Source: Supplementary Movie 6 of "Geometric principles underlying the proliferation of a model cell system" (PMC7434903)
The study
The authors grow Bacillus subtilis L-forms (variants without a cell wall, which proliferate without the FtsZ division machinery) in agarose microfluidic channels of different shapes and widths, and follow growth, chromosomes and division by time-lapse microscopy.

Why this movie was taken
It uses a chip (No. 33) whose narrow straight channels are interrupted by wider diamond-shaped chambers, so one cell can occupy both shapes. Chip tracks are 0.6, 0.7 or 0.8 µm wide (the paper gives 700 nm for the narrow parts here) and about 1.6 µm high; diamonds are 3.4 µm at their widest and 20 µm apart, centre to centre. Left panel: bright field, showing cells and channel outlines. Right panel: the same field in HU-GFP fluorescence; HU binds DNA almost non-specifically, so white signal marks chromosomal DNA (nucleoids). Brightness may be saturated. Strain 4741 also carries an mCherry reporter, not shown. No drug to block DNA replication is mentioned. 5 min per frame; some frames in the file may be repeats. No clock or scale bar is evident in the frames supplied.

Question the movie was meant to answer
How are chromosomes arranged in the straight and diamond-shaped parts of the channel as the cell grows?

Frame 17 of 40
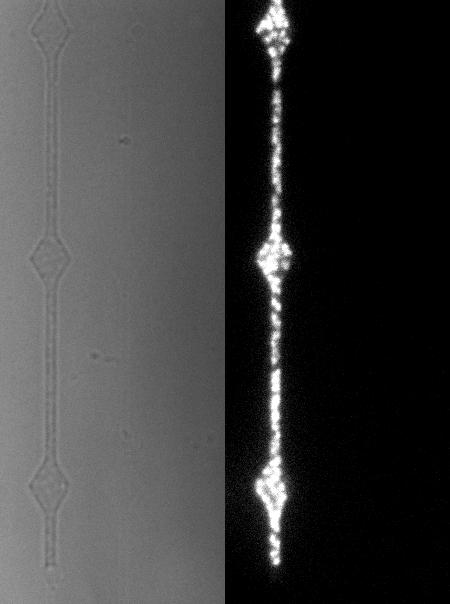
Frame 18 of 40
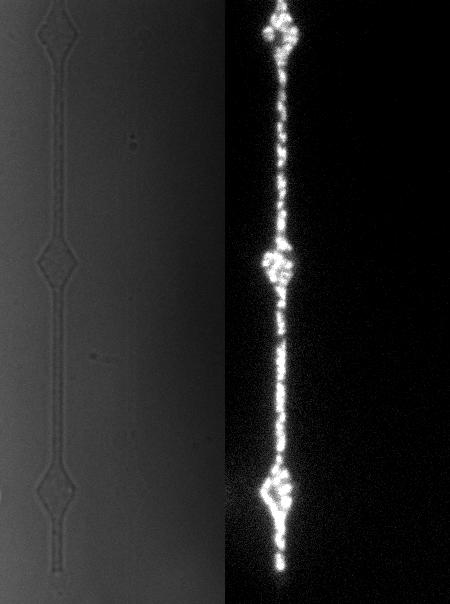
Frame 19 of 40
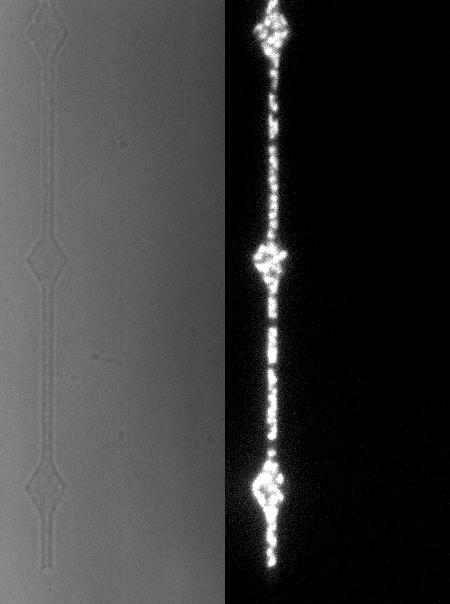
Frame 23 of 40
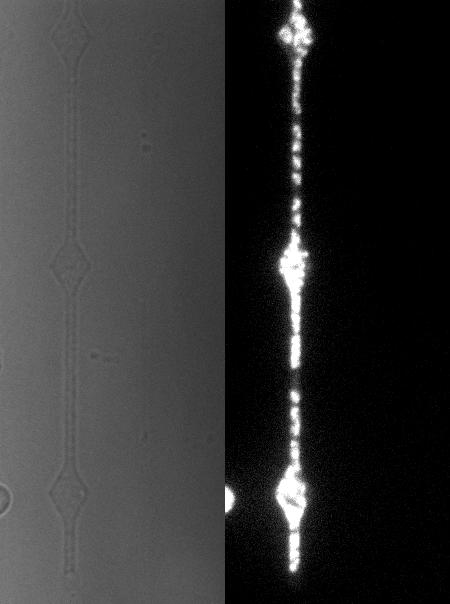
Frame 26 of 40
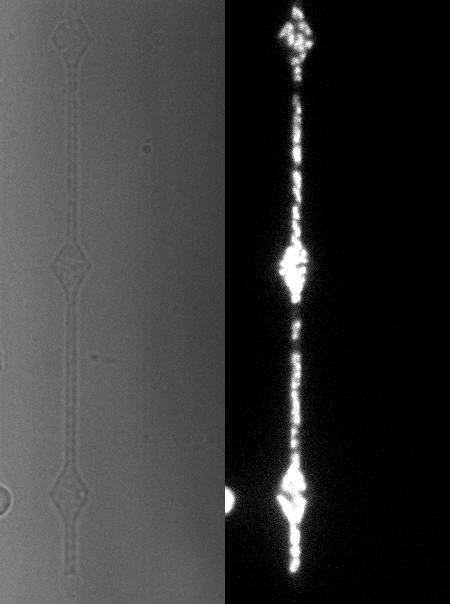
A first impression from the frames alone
The travelling gap may be the moving border between two cells: the lower cell grows as a piston against a blocked end. Seen: a DNA-poor gap starts just above the lower chamber and moves toward the central diamond. Scaled by the 20 µm chamber spacing, it lies roughly 4 µm above the chamber centre in frame 19, 8 µm in frame 22, 12 µm in frame 24 and 16 µm in frame 26. It is wider in frames 23-25 than at first, and a growing file of nucleoids follows it out of the chamber. A separate body occupied that chamber in frames 8-9, and its fusion with the arm was never shown. Inference: the notes treat the gap as a landmark in one cytoplasm, but it could be two apposed DNA-free poles. The lower cell, stalled at its far tip, would then extend into the track and push the upper cell ahead. This would explain why the file behind the gap lengthens without the chamber emptying. No membrane is resolved at the gap, so one-cytoplasm flow remains equally possible.

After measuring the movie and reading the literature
Moving DNA gap may start where cells met
In a channel where one end of the cell is stalled, growth pushes a DNA-poor gap along like a piston; in one event the gap traces back to about where two wall-less bacteria had met, but whether a membrane still separated them is untested.

Wall-less Bacillus subtilis in a narrow channel should be pushed along by its own growth if one end is stalled. The first reader saw a DNA-poor gap move up the track and asked whether it was the border between two cells. The decisive tests, a membrane dye or photobleaching across the gap, cannot be run on this file, so that question stays open.

The gap is real. After wall alignment it lies 4.1, 7.6, 12.1 and 16.2 µm above the lower chamber in frames 19, 22, 24 and 26, and widens early. It then crosses the central chamber and goes on to frame 33. All 3 of 3 gaps followed from this chamber move up.

The motion is piston-like. The lower tip is stalled from about frame 12, and volume below the gap doubles in 44 min; the other gaps give 45 and 57 min. This explains a lengthening file of nucleoids but not whether there are two cells. In Supplementary Movie 4 (1 of 3 other movies opened) an apparently single cell carries a gap that moves likewise, doubles in 43 min and widens.

The history gives the first reader partial support. A separate lower body appears between frames 7 and 8, and a bright-field line crosses the lower chamber in frames 10 and 11. Run back at measured rates, the gap lies at y 487-494 in frame 13; the line was at about 489 in frame 11. This holds for 1 of 3 gaps and one contact. Against it, the full fit falls 16-22% short of the volume below the border, the lower body did not measurably grow over frames 10-13, and frames 13-18 show no resolved gap.

Evidence for lasting membranes is weak. The line is lost soon after contact and is not seen when the gap spans the chamber in frames 28-29, although the automatic line score is noisy elsewhere. Averaged patches show no pole or pinch. The brightness step across the gap is absent in frames 20-22. Yet no DNA was seen to bridge the gap, and tightly apposed membranes could be invisible.

I put fusion near the contact zone at about 45%, intact cells at 27% and an unrelated gap at 26%. The paper shows the contact frames in Supplementary Fig. 3c without comment and mentions bleb re-fusion. L-form fusion is known in Kitasatospora.

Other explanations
1. Two intact cells in tight contact, the first reader's suggestion (about 27%). For: approximate back-trace; no bridging DNA seen in frames 19-33, including a pass through the 3.4 µm chamber; GFP above/below the gap 1.25 and 1.36 in frames 23-24, 1.94 and 1.85 in frames 32-33. Against: that ratio is 0.95-1.04 in frames 20-22, so the step is not constant, and chamber signal contaminates frames 25-26 and 31. GFP in the gap (40-64 in frames 20-26) is like that in the second gap (38-62). No pole or pinch appears in the seven-frame bright-field stack, while the stalled tip does; the gap centre is 1.8 sd darker than the null, but the two other gaps are also darker (1.9 and 3.0 sd), so this is not border-specific. The gap reaches 42 px in frame 31, far wider than the DNA-free cap at the tip.
2. Ordinary internucleoid gap in one cytoplasm, unrelated to the contact (about 26%). For: Movie 4 gap moves 685 to 190 px in 20 frames, doubling 43 min, rms 0.014, widening from 6 to 28 px; 2 of 3 gaps here are of this sort. Against: the approximate border match. That Movie 4 shows one cell is from its outline, not a membrane dye.
3. Drift, splice or display artefact (about 2%). Against: the gap moves relative to registered walls.

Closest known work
PMC7434903 (source paper, opened): same cells and channels, length doubling in straight channels, and a remark that blebs can re-fuse; no border or moving gap analysed. PMC9430406 (opened in passages): induced fusion of Kitasatospora L-forms depends on membrane fluidity and mixes contents; different species, induced, no channels or nucleoid boundary. PMC9961397 and PMC12187137 were seen only as search results, not opened. What is left as new: one example in which the zone where two L-forms met seems to be carried along a channel by growth. Seven searches found no such report; that is not proof of absence.

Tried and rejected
Free phase correlation locked onto the 20 µm chamber repeat; replaced by limited-range wall matching. The first line score was spoiled by the bright speck in the lower chamber and a poor scale; redone on wall contrast, it still does not separate border from non-border frames overall, so the line claim rests mainly on the images in checks. The bright-field kymograph shows no moving defect but is too noisy to decide. The GFP step as proof of two cells was rejected: absent in frames 20-22, contaminated later. Chamber emptying: not measurable, clipped. A second contact, arm with top body near frame 14, could not be followed: dark spots near y 90-96 recur in frames 14-26 without resolving into one travelling gap, so it gives no support.

